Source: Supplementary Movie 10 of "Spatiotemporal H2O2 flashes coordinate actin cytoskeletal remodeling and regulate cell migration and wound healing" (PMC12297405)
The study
The authors use cultured human epithelial cell lines to ask what DUOX2, a membrane enzyme that makes hydrogen peroxide, does in cell movement and in the closing of scratch wounds, and how it relates to the mechanically activated calcium channel PIEZO1.

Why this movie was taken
It is part of the tests of PIEZO1 in scratch assays. A confluent monolayer of BxPC3 (human pancreatic) cells, with DUOX1 and DUOX2 knocked out by CRISPR, was scratched with a pipette tip to make a linear cell-free gap. The cells were treated with the PIEZO1 agonist Yoda1 (5 µM), given 30-40 min before wounding and again in fresh medium before imaging. Brightfield, no fluorescent marker; one image every 30 min; the assay is described as 24 h with a 2X objective. Scale bar stated as 100 µm. One panel; the first and last frames seem to differ in magnification, so the file may switch to a closer view and may replay the period. No clock is visible in those two frames.

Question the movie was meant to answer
How do the two edges of the gap move over time in cells lacking DUOX1/2 when PIEZO1 is activated, and do all parts of the edge behave alike?

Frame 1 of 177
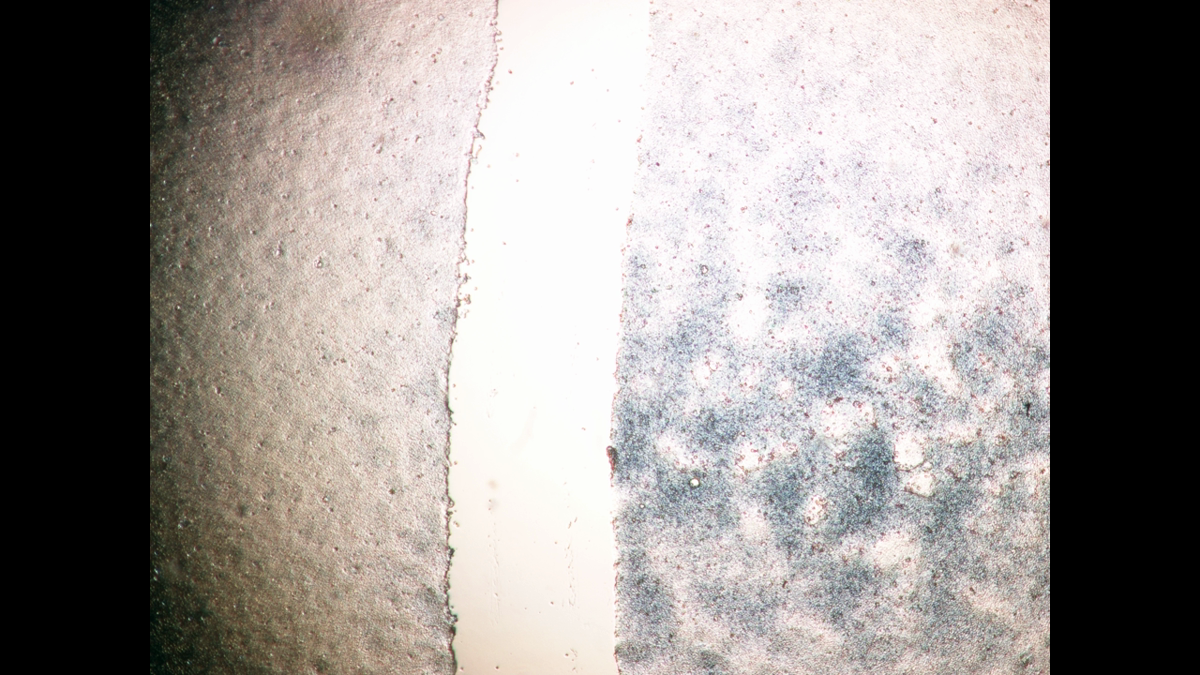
This is a sheet of BxPC3 pancreatic epithelial cancer cells just after a pipette tip has torn a strip out of it. Cells facing such a gap lose neighbours on one side. In epithelia generally, they then polarise, push lamellipodia onto the bare substrate and pull the cells behind them through cadherin junctions, so the sheet advances as a unit. PIEZO1 opens when membrane tension rises and admits calcium, which affects actomyosin contraction and adhesion turnover. Calcium also binds the EF-hands of DUOX enzymes and switches on hydrogen peroxide production. Here Yoda1 favours PIEZO1 opening while DUOX1 and DUOX2 are absent, so the test is how the edges move when the channel is activated but that peroxide source is missing. In keratinocytes, Yoda1 has been reported to slow closure by promoting edge retraction; whether that applies here is open.

At this moment neither front has visibly advanced: the gap is continuous and nearly cell-free, with fairly smooth margins and no protruding fingers. Small rounded bodies along one margin are probably cells damaged or loosened by the scratch. The sheet on the other side is mottled, with pale patches that could be thin spots, fluid-lifted domes or partly uneven lighting; single cells are not resolved well enough to decide.

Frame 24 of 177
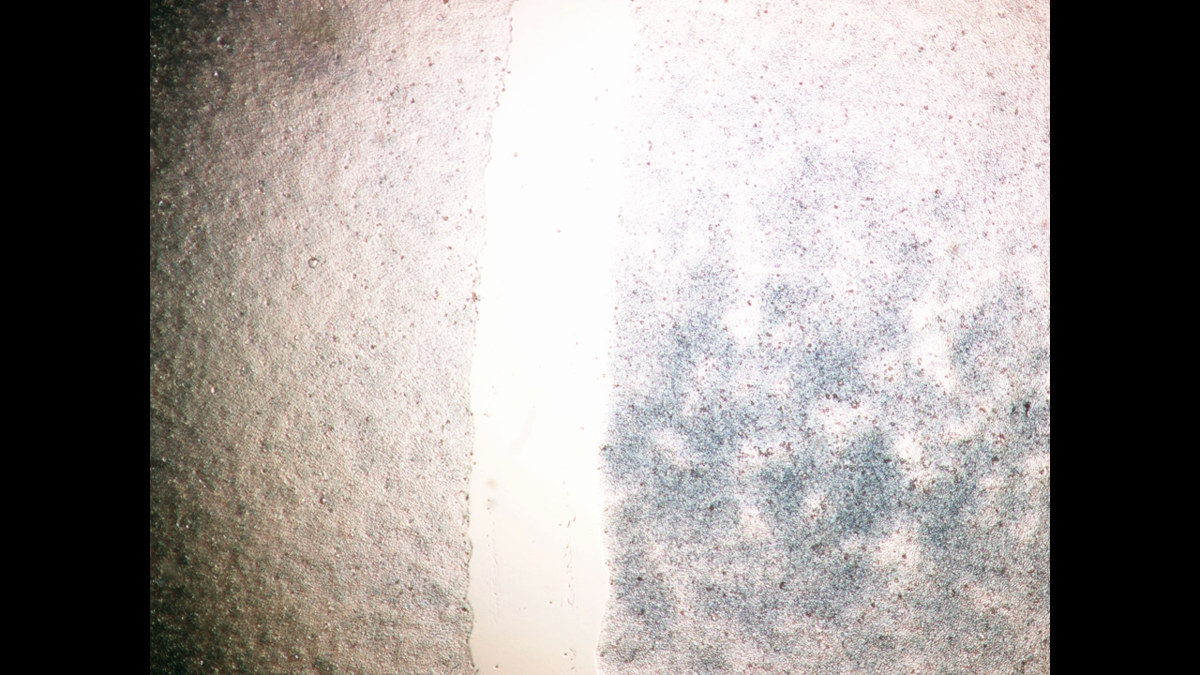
Both sheet edges are now advancing onto the bare substrate, and the gap has lost roughly a fifth of its width. This is cell movement rather than stage drift, because marks on the exposed surface stay put. The left sheet moves steadily from the start, while the opposite front barely shifts at first and gains most of its ground late in the interval. Advance is broadly even along each front, with no leader-cell fingers and no sustained retraction at this resolution. Cells lacking DUOX1/2 can therefore migrate collectively with Yoda1 present, though only a comparison with other conditions could show whether they are faster or slower.

The left margin's dark, beaded rim thins and smooths, probably as bunched edge cells flatten and spread and loosened cells detach; a clump on the other margin also disappears. Deeper in the mottled sheet, the pale patches fade but scarcely move, so the advance may so far rely mostly on cells near the edge spreading and crawling.

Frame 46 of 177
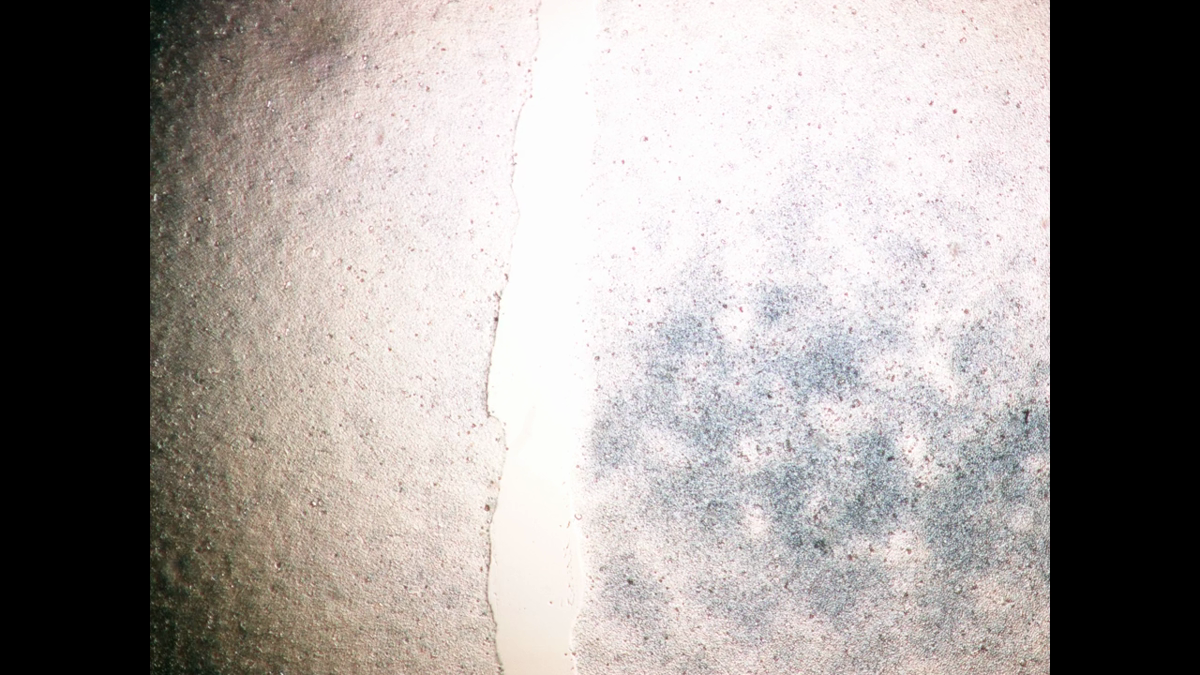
Both fronts keep closing the gap, at their fastest so far: it loses roughly another third of its original width, more at its upper end. The right front, slow to start, now matches the left and has come close to the scrape marks on the bare surface, which stay put.

The sheets are being stretched behind this advance. Cells near each margin move inward, but cells deep in the middle and lower left sheet move away from the gap, by up to about a tenth of its original width, and deep cells in the lower right sheet drift back less. The two-way flow may mean that interior cells contract and pull rearward while edge cells crawl forward, a retraction that does not carry the margin with it; PIEZO1 calcium entry could drive it, but neither was imaged. The pale patches on the right stay fixed while cells pass through them, so they do not report cell movement.

As the rearward flow peaks, the left front stops being uniform. A stretch near mid-length stalls beside advancing neighbours, leaving a notch and a small step, and a second stretch lower down stalls at about the same time. Their rims become darker and sharper. Actomyosin tension, crowding or poor adhesion could hold them; the margin itself does not move back.

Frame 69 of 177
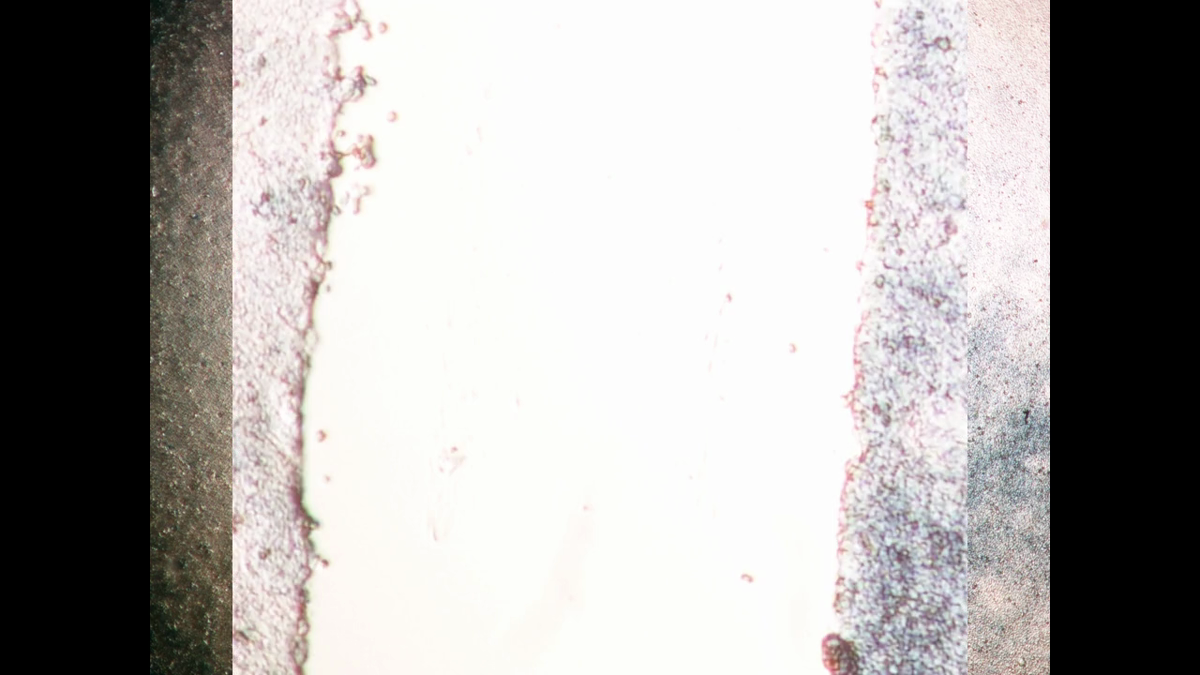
The left sheet now advances unevenly. The stalled stretch near mid-length stays almost fixed while cells above and below keep crawling, so the notch deepens into a bay, and the second stalled stretch lower down also holds its place. A smaller bay near the upper end shows briefly and then fills. The lasting bays keep a sharp, dark rim without moving back, so protrusion has stopped and the edge has not retracted. Both rest along one line of scrape marks on the bare surface, so damaged substrate may hold cells there, although cells between the bays have crossed that line. A contractile actin cable, possibly reinforced by PIEZO1-driven calcium entry, remains possible. The right front gains only about a third of what it gained in the previous interval, the interior of both sheets quietens, and the gap remains open.

The sudden wide gap is not cell retraction: the movie has switched to a closer view that replays, from wounding, the middle part of the field around the upper lasting bay. Here the bodies along the left margin resolve as rounded cells and clusters dangling from the torn edge, supporting scratch damage. In the right sheet, packed cells continue across paler areas, so those are not holes in the monolayer.

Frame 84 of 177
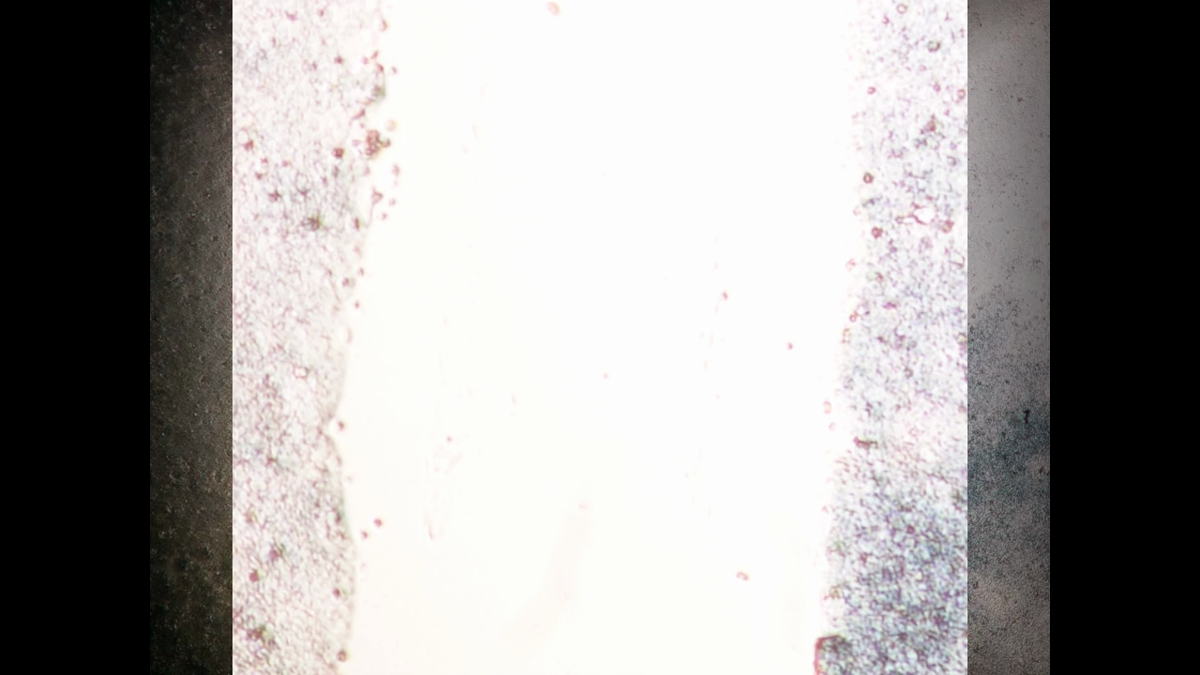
In this closer replay of the first three hours, edge cells flatten from a bunched, torn rim into thin spreading margins, and both fronts advance over bare substrate that stays put. The gap loses about a tenth of its width. The left sheet supplies most of this, moving steadily, while the right gains perhaps half as much. The right rim's sharp outline fades as cells thin out, consistent with lamellipodial spreading, though protrusions are not resolved. The upper-left dangling cell clusters compact and the sheet reaches them, suggesting that it crawls beneath or absorbs them.

A shallow notch forms in the left margin near mid-length as cells on either side bow forward. Its deepest point still moves toward the gap, so local lag, rather than retraction, creates it. It lies well short of where the wider view showed the margin stalling.

Behind the right front, a small bright opening appears between cells and persists. Neighbours may be pulling apart under traction, perhaps aided by PIEZO1-driven contraction, or a cell may have been lost. More dark, rounded cells also dot the left sheet; they could be dividing, dying or loosely attached.

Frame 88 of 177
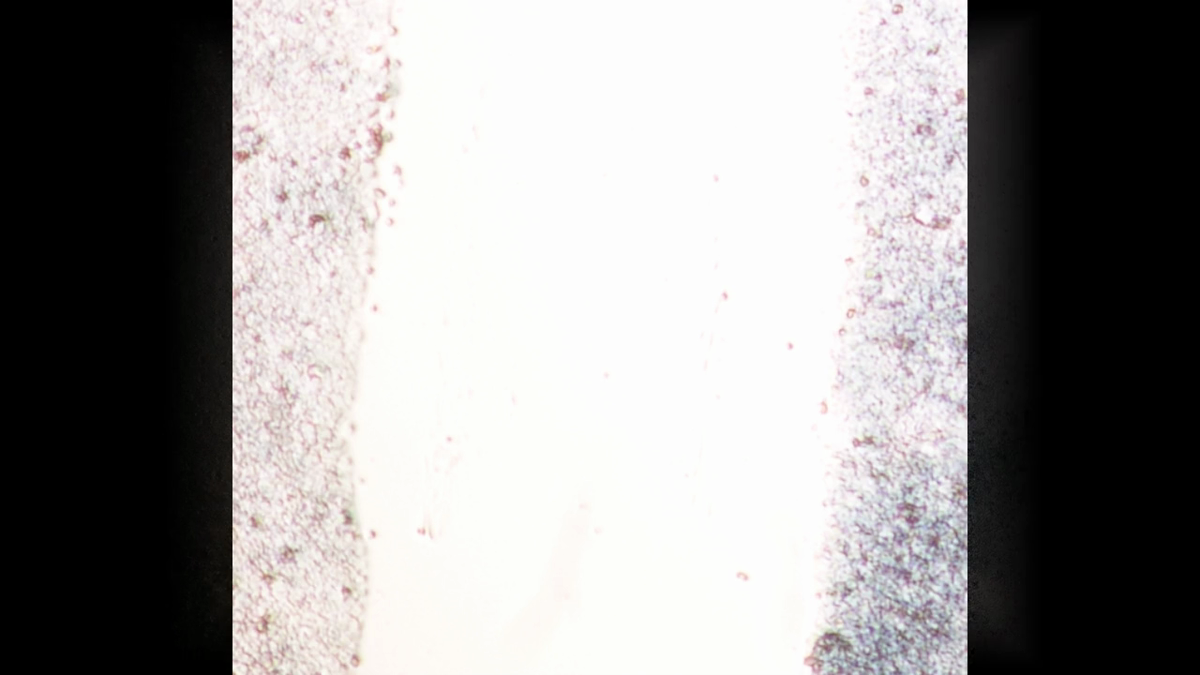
The left sheet keeps crawling into the gap, and its mid-length notch is now almost filled. Cells in the notch catch up with those on either side, leaving a nearly straight margin, so the lag was temporary and no fixed arrest has begun at this site. Lamellipodial crawling and pulling by flanking cells could fill it, although neither protrusions nor actin is resolved.

Dark cells inside the left sheet also shift toward the gap, by most of the margin's step. Cells in the strip behind the edge are therefore joining the advance, probably through cadherin coupling, with some stretching near the front. The right sheet gains very little along its whole length.

Behind the right front, the opening persists but changes from a branched to a compact shape, as neighbouring cells rearrange around it. A rounded body has shifted to a scrape mark, suggesting loose attachment rather than migration.

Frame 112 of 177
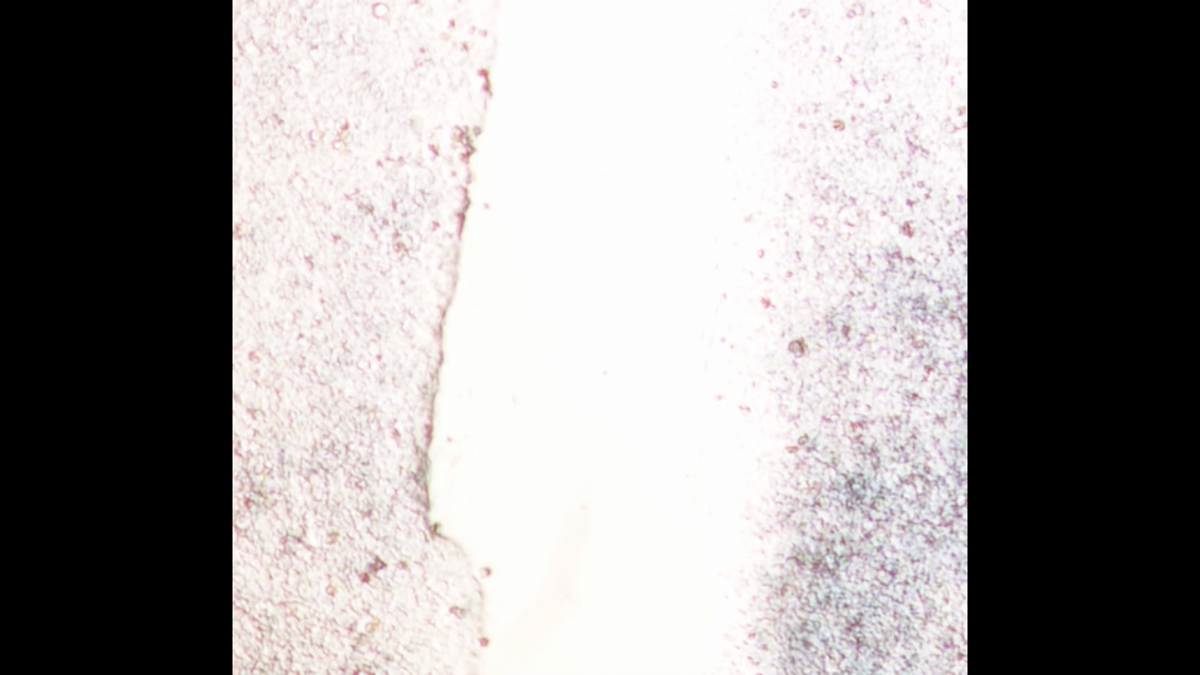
Both sheets now migrate as coupled units near the gap, removing roughly two-fifths of the remaining width. On the upper left, a dark cell cluster well behind the margin travels about as far as the front, and clumps on the torn rim ride with it. The right sheet, no longer lagging, matches the left. A dense patch inside it also shifts toward the gap, by about half the front's advance, so cells ahead of it spread and leave a thin, sparse-looking margin. This coupled strip is only part of the sheet: over the same hours the wider view showed cells much deeper on the left moving the other way, so tissue between them is being stretched.

The left front begins nearly straight, then cells just below mid-length almost stop while those lower down continue, which creates a step. The arrest then spreads upward within about an hour and a half, slowing the rim through and above mid-length. It matches the stall in the wider view and follows an even advance, again without retraction of the margin. The rim comes to rest along a line of scrape marks on the bare surface, and darkens and smooths there. Poor adhesion at damaged substrate could stop the cells; actomyosin tension along the free edge, possibly raised by PIEZO1 calcium entry, is also possible. With DUOX1/2 absent, their peroxide is not required for such a stall.

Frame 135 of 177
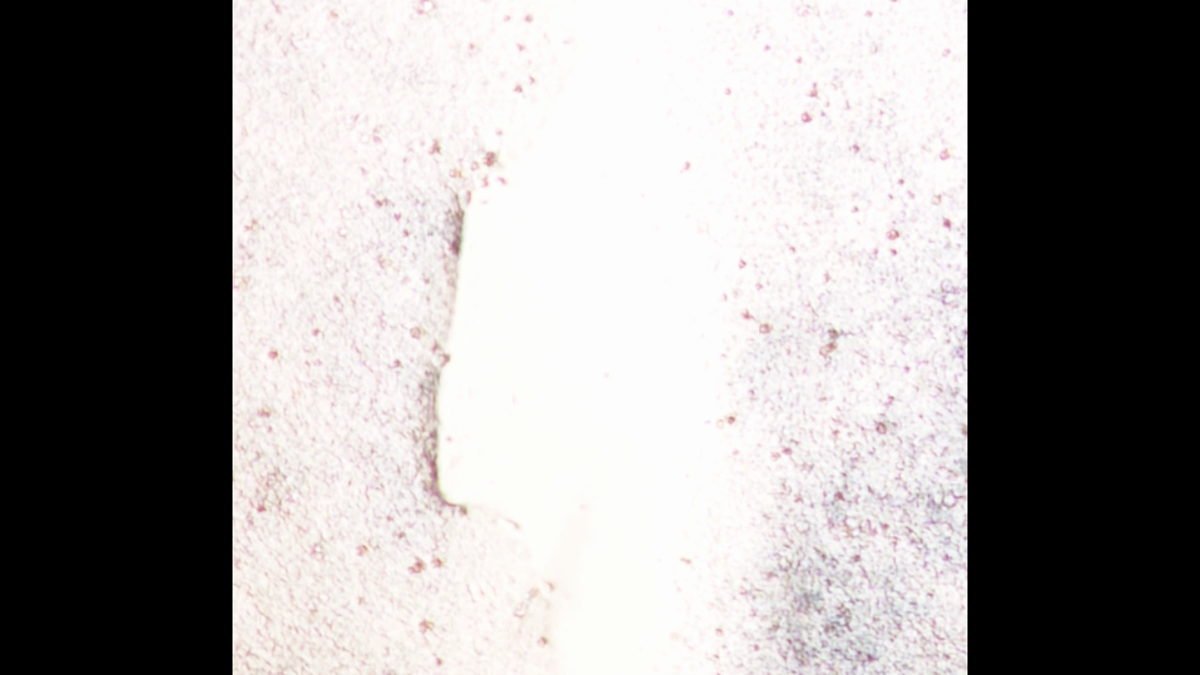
The left sheet now divides into crawling and arrested stretches. Cells at its upper and lower ends keep advancing, and the gap shrinks to about two-thirds of its width at the upper end and just over half at the lower. The margin between them stops: its last creeping part, around mid-length, comes to rest early in the interval, leaving a long, steep-sided bay whose rim then stays put.

The arrested rim darkens into a thick band, most clearly at the bay's two ends. Cells from further back keep creeping toward the rim while it stands still, so they are compacting or piling up against an edge that does not yield. Actomyosin tension, possibly raised by PIEZO1 calcium entry, could hold it, as could a rolled edge or the damaged substrate along the scrape line. The rim does not retract, and lower flank cells slightly encroach on the bay's corner.

In the lower lobe, interior dark cells travel nearly as far as the front, so coupling persists there. The right sheet gains modestly, and its dense patch pales, probably as cells spread. One rounded cluster there drifts away from the gap, suggesting that it sits loosely on top.

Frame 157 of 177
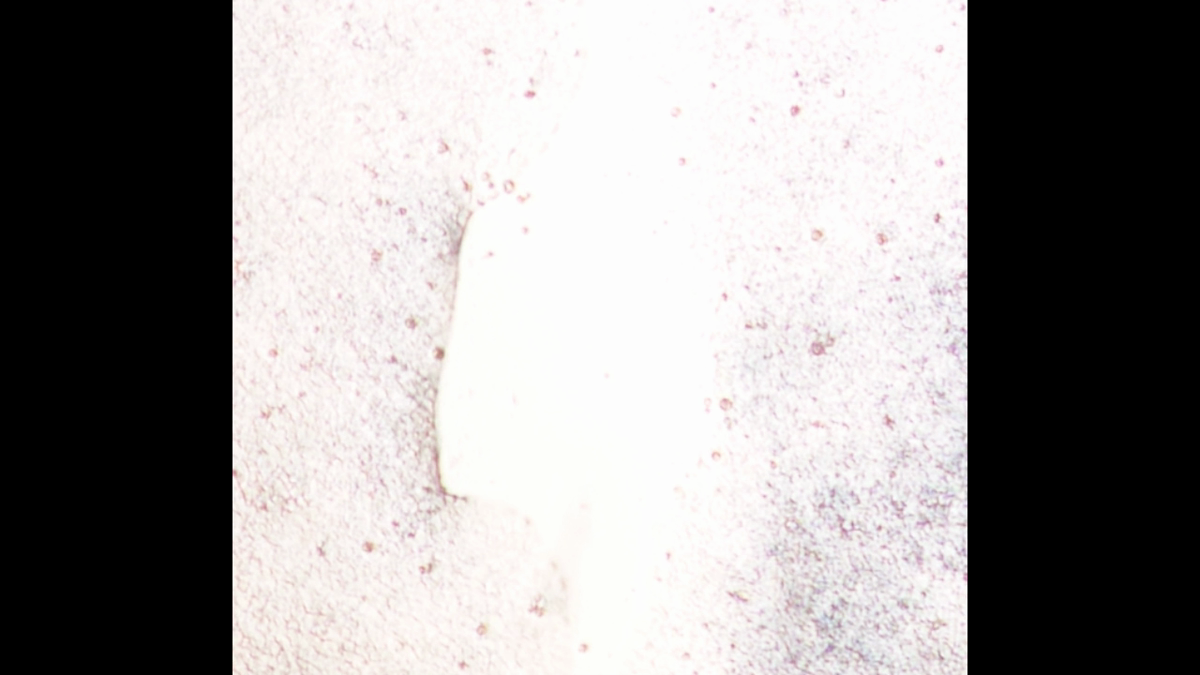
The arrested stretch of the left sheet still does not advance, but cells at its two ends creep along the bare surface and shorten the bay slightly from above and below. The rim between them smooths from a kinked margin into a continuous, thin arc. This fits tension carried from cell to cell, probably by actomyosin, although a contracting purse-string alone should also draw the middle forward, and it has not moved. Flank crawling therefore probably does the filling.

The thick dark band behind the rim gradually fades, as crowded cells there probably flatten or rearrange. Since the edge stays arrested, crowding is unlikely to be what holds it; tension or poor adhesion remains possible, and PIEZO1's role is untested here.

Elsewhere, both sheets gain only modestly. Near the right front, rounded cells stand out and persist; they may be dividing, dying or loosely attached. The gap stays open.

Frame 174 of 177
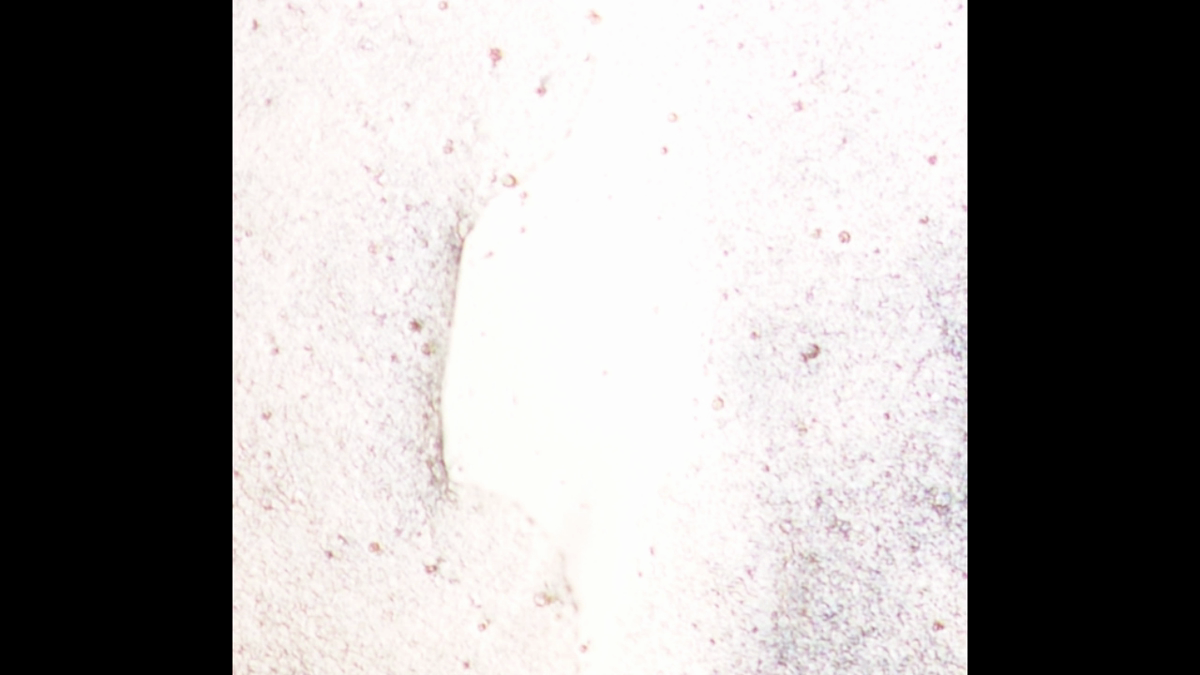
The long-stalled bay in the left sheet is slowly closing, mostly from its ends. At the upper end, flanking cells cross the corner obliquely and cut off part of the bay; at the lower end they encroach less. The deepest part of the rim, toward the lower end, also edges forward slightly while marks on the bare substrate stay fixed, and the arc becomes shallower.

That small forward movement weakens my objection at frame 157 to purse-string tension: a cable anchored at the two flanks could now be helping, although spreading beneath a smooth rim would look similar. Either way, the arrest is strong slowing rather than a permanent block, with no clear retraction.

Elsewhere, both fronts keep creeping and the gap stays open. One rounded cell in the right sheet travels steadily toward the gap, outpacing the front while another beside it barely shifts, so it probably moves loosely over the monolayer. Without DUOX1/2, some late closure continues under Yoda1, but PIEZO1's contribution cannot be isolated here.

